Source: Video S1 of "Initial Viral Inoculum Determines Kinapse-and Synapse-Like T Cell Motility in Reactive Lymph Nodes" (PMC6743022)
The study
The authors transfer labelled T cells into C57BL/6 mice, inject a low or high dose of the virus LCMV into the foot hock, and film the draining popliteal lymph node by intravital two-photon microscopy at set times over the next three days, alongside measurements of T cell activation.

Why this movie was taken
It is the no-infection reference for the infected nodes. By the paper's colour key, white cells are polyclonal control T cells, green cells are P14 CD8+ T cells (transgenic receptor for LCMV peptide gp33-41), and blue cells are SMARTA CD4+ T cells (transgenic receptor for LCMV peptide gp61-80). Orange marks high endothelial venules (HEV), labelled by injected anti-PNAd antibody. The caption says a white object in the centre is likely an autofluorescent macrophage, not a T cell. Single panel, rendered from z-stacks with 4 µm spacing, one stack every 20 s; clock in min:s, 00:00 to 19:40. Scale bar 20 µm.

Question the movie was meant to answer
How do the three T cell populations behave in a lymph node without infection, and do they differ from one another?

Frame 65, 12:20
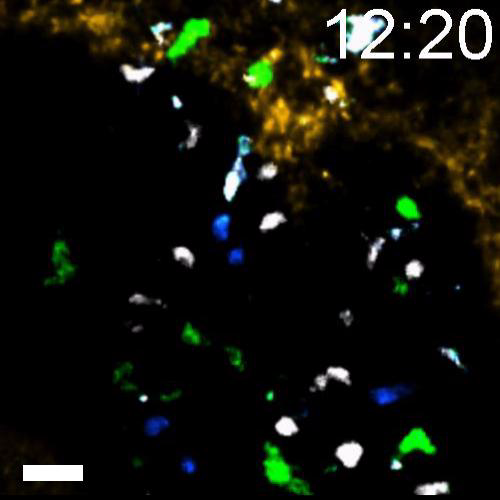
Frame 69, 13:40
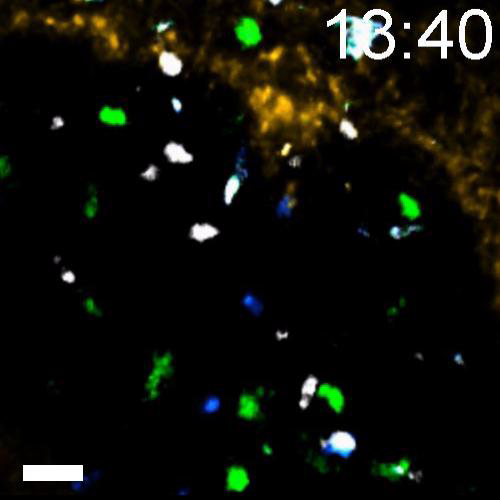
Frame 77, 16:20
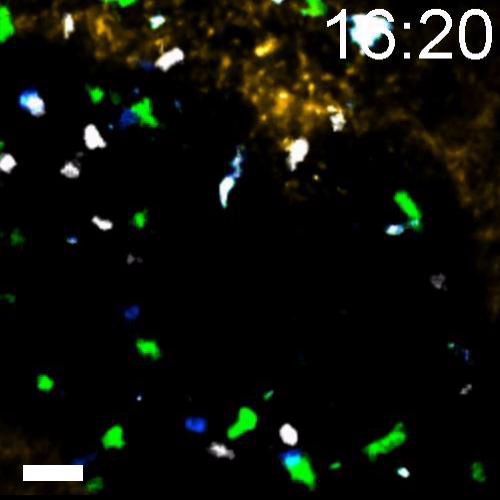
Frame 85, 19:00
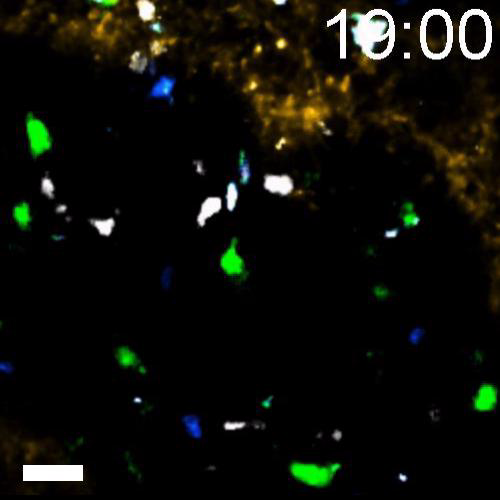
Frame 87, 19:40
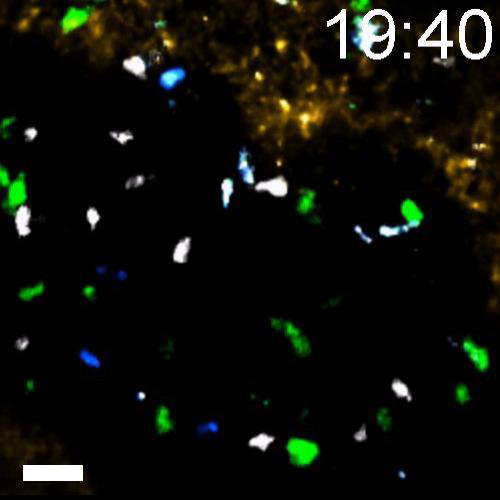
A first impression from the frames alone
All three T cell populations vacate a rounded central area while cells persist around its rim. In the frames, this area holds cells of every type through 14:20. From about 15:20 it is nearly empty over several cell diameters, while T cells form an arc along its left and deep sides. The central macrophage, the second body and the PNAd signal remain visible, so uniform loss of the image is unlikely. Inference: slow axial drift may have brought a T-cell-poor compartment into the volume, such as a convex B cell follicle edge or a lymphatic space. Alternatives are a local stromal change or light damage. Probably not strict exclusion, since a P14 cell enters by 19:40.

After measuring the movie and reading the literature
A passing T cell gap in resting node
In one movie of one resting lymph node, labelled T cells of all three kinds were missing once, for about four minutes, from a rounded patch roughly 70-80 micrometres wide; the gap is real in the images, but sparse labelling, random movement and slow depth drift could produce it, and its cause was not tested.

The deciding test cannot be run: the raw stacks, a depth re-registration and B cell or stromal labels are not available. What follows is one event in one uninfected movie.

The gap is seen. In all 12 frames from 73 to 84 (15:00 to about 18:40; 10 after removing near-duplicates) the largest cell-free circle had a radius of 100-121 px, 33-40 µm, against mostly 64-97 px before. Objects in the disc fell from 6-8 to 1.0, while the lower field outside it held at 16 and the upper and left parts gained cells. Control, P14 and SMARTA cells were all missing, though dim fragments remain at frames 79 and 80. No earlier place stayed empty so long: 11 frames against at most 5 for a 75 px disc.

The cause is inferred. Only transferred cells are visible; the space between holds unlabelled lymphocytes (established knowledge). At the paper's 15-16 µm/min, each cell crosses tens of micrometres in four minutes and can leave the 44-64 µm stack. Independent walkers following this movie's own falling density gave an equally large lasting circle in 9.7% of 300 runs, a fixed 75 px disc empty that long in 46%, and a disc as depleted in 30%. Chance alone is thus uncommon by one measure and ordinary by two.

Depth also drifts. The HEV pattern changes, and three autofluorescent bodies near the area fade to about half or less, with swings between frames. At onset, 3 of 6 bright objects in the disc vanished without a match within 10 µm, against 34 of 184 earlier; at 13 µm it is 1 of 6 against 15 of 184. This favours some loss in depth, on few cells. Against drift alone, at frame 79 the rim body has recovered and the area still has no bright cell, while earlier frames with an equally weak body contain cells. A T-poor compartment such as a follicle edge stays possible, so the reader's inference is partly supported. A P14 object is inside by frames 85-87, which argues against strict exclusion.

The five other movies opened are too sparse to test repetition, and none is uninfected.

The paper's text, Figures 1, 2 and 5 and the supplement do not mention or plot the gap. The nearest paper opened warns of drift and shallow-volume effects in uninflamed nodes.

Shown: one transient gap, and changing landmarks. Inferred: that sparse sampling by chance, with drift, made it; I file it as an artefact in that sense. Untested: exclusion, a tissue boundary, or light damage.

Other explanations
1. Drift alone into a T-poor compartment (follicle edge, sinus, vessel): about 17%. For: landmark fading, HEV change, in-place losses at onset. Against: frame 79 has recovered landmarks and no bright cell; specks persist; cells are inside again by 84-87. No compartment label exists, so not excluded.
2. Local exclusion or stromal/chemical change at constant depth: about 5%. For: rim density kept while the centre falls to 0.21 of it. Against: walkers without exclusion reproduce it in 10-46% of runs depending on the measure; a P14 object is inside by 85-87; one event.
3. Light damage: about 2%. No new arrested or autofluorescent cells seen at the site by eye; cells re-enter. Not measured further.
4. Bleaching, signal loss or display scaling: about 1%. Outside counts unchanged; landmark signal recovers between frames.

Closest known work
Nearest: PMC4334969 (opened), CD8+ T cells in uninflamed nodes; describes drift, shallow depth and cells leaving the volume within minutes, and uses autofluorescent particles to measure drift. Same setting and caution; no transient cell-free patch in the passages read. What is left as new: only the single gap itself, with no tested biological cause.
- PMC10243635 (opened): random walk on the conduit network; most of it promotes uniform exploration, with remotely accessible regions at the poles and near the medulla. Fixed structure, not a minutes-long gap.
- PMC4755752 (opened): naive T cells stay in the paracortex, apparently random motion at 10-15 µm/min, B cells go to follicles. Basis for chance and follicle readings.
- PMC8341626 (opened): labelled cells appear isolated because unlabelled ones are invisible.
- PMC10672806 and PMC4865483 (no passage matched) opened; nothing matching seen.
- PMC9715433: search result only, not opened.

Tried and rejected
- Frame-wide dimming: rejected, outside counts unchanged.
- Duplicate frames: real, but an 11-frame empty run remains without them.
- Lateral shift: registration stays under about 10 px with no jump at 73.
- Depth as sole driver: landmarks do not predict counts before 73, though in-place losses at onset (3 of 6) leave it open.
- Constant-density nulls: replaced by the null with this movie's density course. All are idealised walkers ignoring stroma, clustering and segmentation fragments; speed was taken from the paper, not tracked here.
- Other movies as controls: too sparse.

